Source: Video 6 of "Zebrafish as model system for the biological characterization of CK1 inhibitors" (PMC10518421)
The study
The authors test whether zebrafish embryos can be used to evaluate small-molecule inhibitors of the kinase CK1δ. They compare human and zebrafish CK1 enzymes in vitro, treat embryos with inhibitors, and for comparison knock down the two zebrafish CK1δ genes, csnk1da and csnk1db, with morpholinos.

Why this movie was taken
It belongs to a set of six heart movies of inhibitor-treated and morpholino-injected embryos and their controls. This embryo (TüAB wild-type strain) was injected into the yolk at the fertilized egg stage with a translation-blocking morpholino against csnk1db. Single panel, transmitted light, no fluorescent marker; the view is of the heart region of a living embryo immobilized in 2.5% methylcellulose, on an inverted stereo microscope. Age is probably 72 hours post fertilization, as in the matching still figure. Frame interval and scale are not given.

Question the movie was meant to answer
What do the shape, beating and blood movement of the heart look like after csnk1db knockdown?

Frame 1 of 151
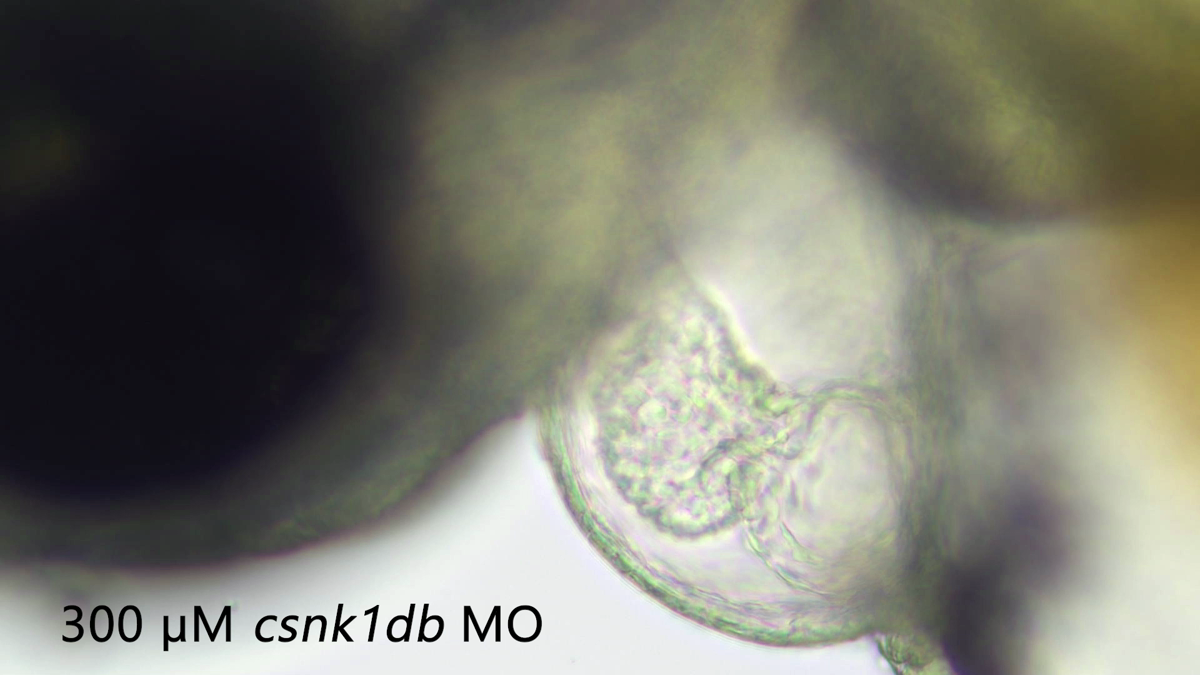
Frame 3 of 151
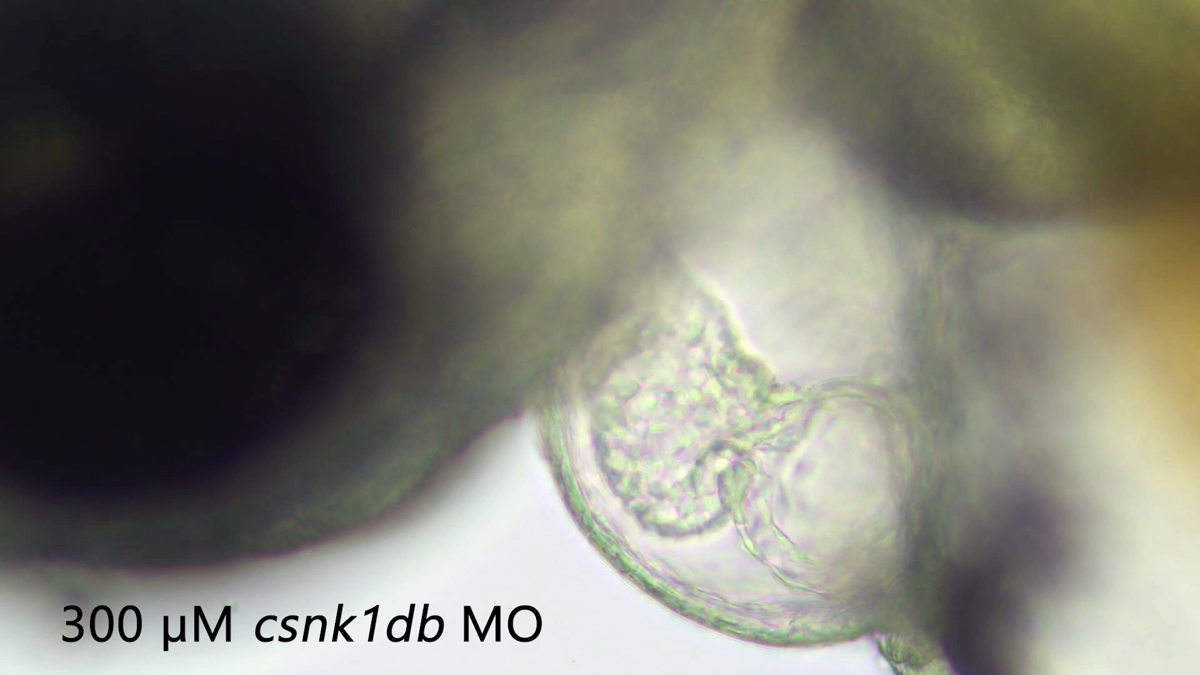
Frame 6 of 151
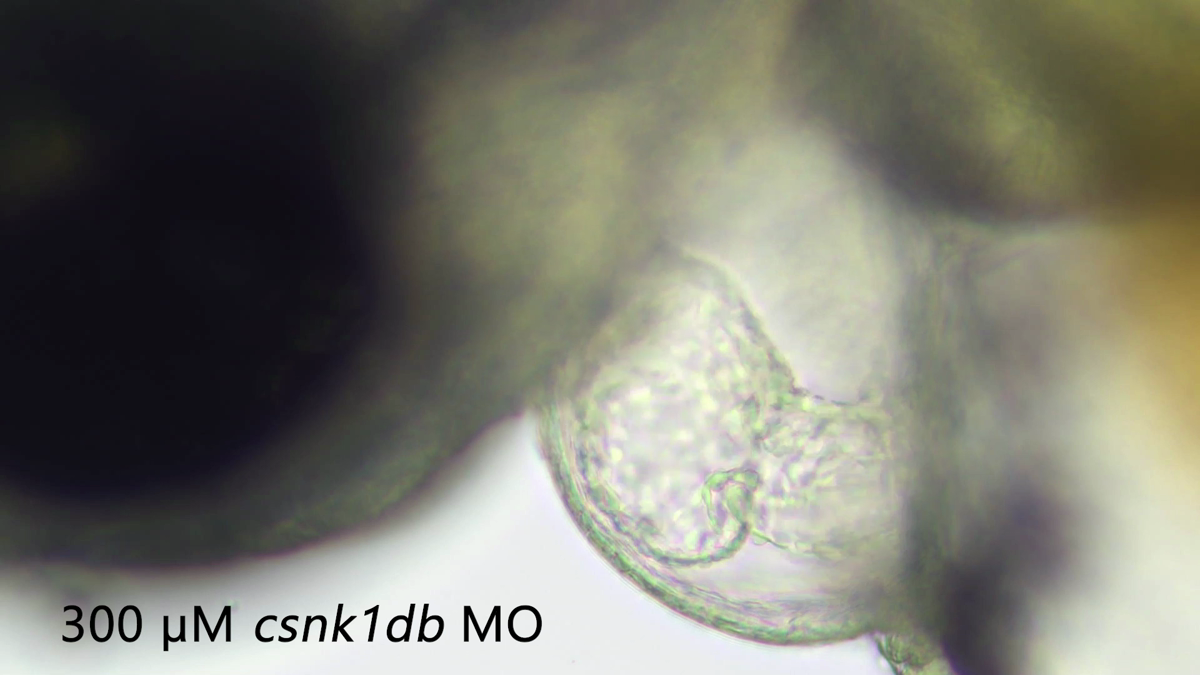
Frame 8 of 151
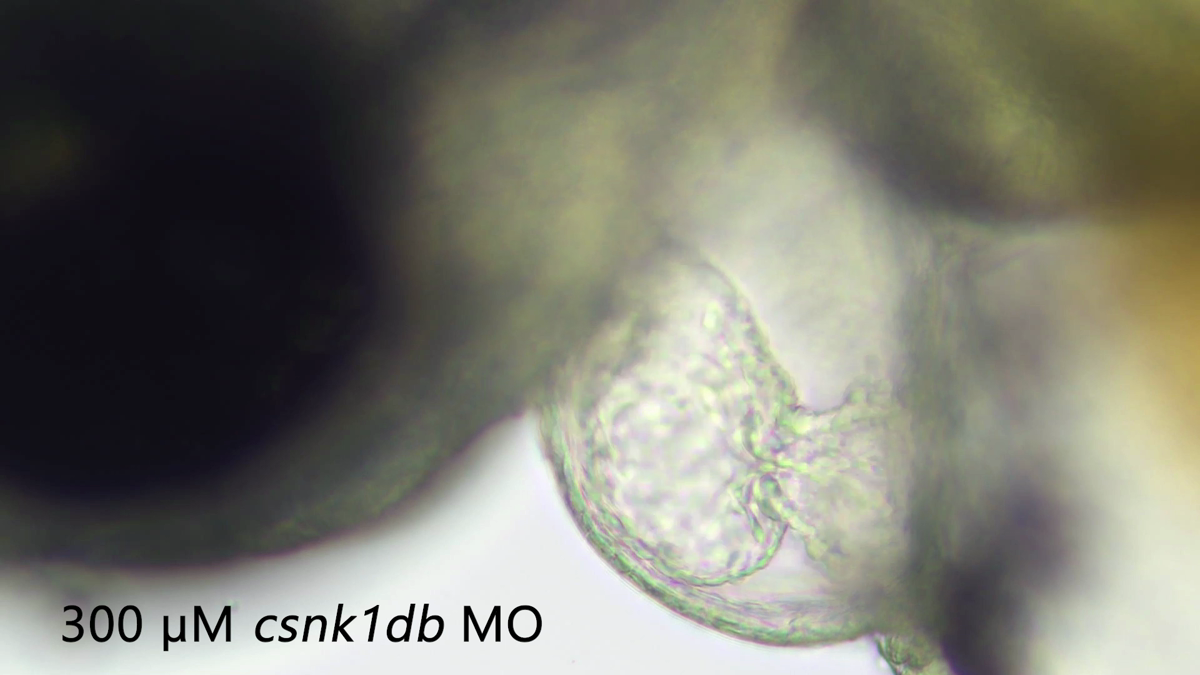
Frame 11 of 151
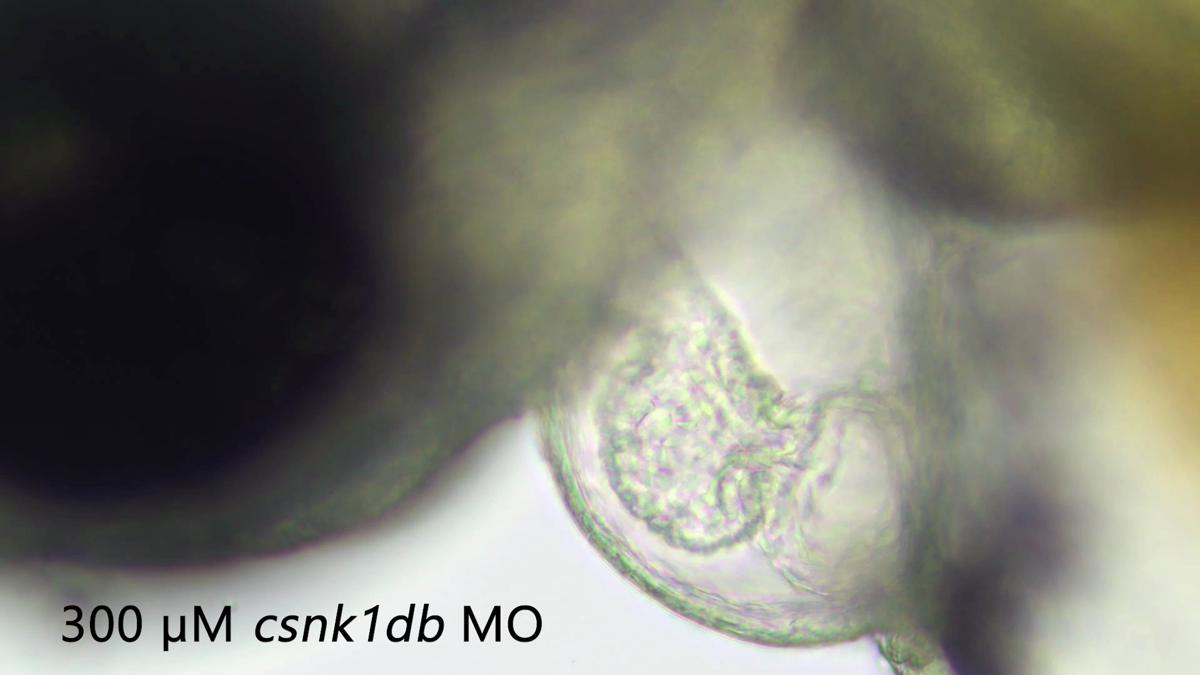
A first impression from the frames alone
Vigorously beating heart with no visible red cells. Seen: the relaxed atrium stays clear in every cycle, the filling ventricle becomes paler, and the cobbles and dark flecks return to the same sites, as wall cells would. The notes report a dense red-cell mass in the control heart and sparser cells in the csnk1da morphant. Inference: few red cells are made, they are held outside the circulation, or they have been lost. If the difference between paralogues repeats, csnk1db may matter more than csnk1da for red-cell supply. Morpholino toxicity is a real alternative.

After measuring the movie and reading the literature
A beating heart almost empty of blood cells
In the one filmed zebrafish embryo injected with a csnk1db knockdown reagent, the heart beats at the controls' rhythm per frame but is almost empty of red cells (one clear cell in 14 relaxed-heart frames), while a still, blood-coloured patch beside the yolk hints that cells were made and collected elsewhere.

What could not be tested comes first. There is one csnk1db movie, no view of the tail or yolk vessels, no haemoglobin stain, no rescue and no mutant. The cause of what follows is open.

In both control embryos red cells fill the heart. In the csnk1db morphant both chambers change size on every beat but the fluid is clear. In 14 relaxed-ventricle frames, one per beat, I find one clear red-cell-like spindle (frame 28) and one uncertain spot (frame 122). In csnk1da, 7 of 7 relaxed frames shown hold many outlined cells. Lumen absorption agrees for the controls: 0.1% of csnk1db ventricle pixel-frames exceed 0.10, against 64-88%. The gap to csnk1da is smaller (4.4%), and my earlier larger figure for csnk1da was mostly yolk. The wall texture repeats from beat to beat (correlation 0.96 against 0.78-0.82), as the first reader said. The beat takes about as many frames as in the controls.

Two results cut the other way. An automatic blob counter fired in every csnk1db beat (15 of 15), so the cell count rests on the eye. A bright rounded patch drifts slowly along the upper ventricle and may be an attached cell.

Where are the cells? A blurred amber patch at the right edge has a blood-like colour ratio in 9 of 9 sub-boxes, separate from this embryo's yolk, and does not move. Known blood in 3 of 4 other embryos shares or exceeds that range; the DMSO embryo does not. A second colour ratio is uninformative. I favour cells made and held, or spilled, outside the heart, but failed production and loss stay open.

The paper says that morphant hearts did not pump blood, slightly less severely than with inhibitors, and figure 11 shows the pale csnk1db heart and amber edge. The parts read do not describe a nearly cell-free heart beating at control rhythm; these chambers are not congested. The csnk1db embryo in figure 6B has a faintly red heart, so emptiness may vary.

The nearest known case opened is the VEGF-A morphant: an essentially normal-looking heart, no circulating red cells, cells collected in the tail in some embryos. This is a new instance of that kind of phenotype. A difference between paralogues cannot be claimed from one embryo each. Counting circulating cells and staining haemoglobin in injected siblings and a mutant would decide it.

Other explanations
(a) Few red cells made, about 17%. For: almost empty lumen, no cell count. Against: blood-coloured patch, faint red heart in figure 6B. (b) Cells lost by bleeding or breakdown, about 15%. For: pooling and extravasation look alike here. Against: no blood colour in the visible pericardial space. (c) Optical: cells present but not seen, about 4%. For: brightest background of the set (236-238 against 161-194). Against: background-normalised absorption stays low; the one passing cell is sharply resolved; csnk1da cells are resolved in a similar view. (d) Mixed or other, about 9%. Upstream of all of these, morpholino toxicity or delay remains open and could not be tested.

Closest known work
Nearest: PMC2448381, VEGF-A morphant, passages opened: enlarged pericardium, essentially normal-looking heart, no circulating red cells, with red cells collected in the ventral tail in a subset. Same kind: heart present, cells made but not circulating. Differs: gene, site of collection, demonstrated vessel defect. PMC10518421 (source, opened): the same embryo, non-pumping and congestion. PMC3197495 (beta-lapachone, passages opened): few or no circulating erythrocytes through erythrocyte death, but with bradycardia and reduced shortening. PMC3511394 (Rap1 morphant, passages opened): a pump and conduction defect with lower heart rate, unlike here. PMC6525236 (cul4a, abstract only): failed erythropoiesis, model for rival (a). Searches in checks returned no other csnk1db circulation report. Left as new: only the description, in one csnk1db morphant, of near-empty chambers with control beat per frame and a static blood-coloured patch.

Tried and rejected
Strict absence of cells: rejected (frames 27-28). Optical artefact: unlikely. Large-box colour contrast between the morphants: withdrawn, yolk was inside the csnk1da box; replaced by lumen boxes. Automatic yellow-blob count: failed, fired in 15/15 csnk1db beats and in all beats of csnk1da and both controls. Unmatched peaks at frames 19, 50, 58: probably timing jitter, not proven. Beat-period signal in the amber patch (sd 0.09): also in yolk and behind the wall, so not evidence of flow. Apparent two-beat alternation: a period of about 10.5 frames sampled in whole frames.

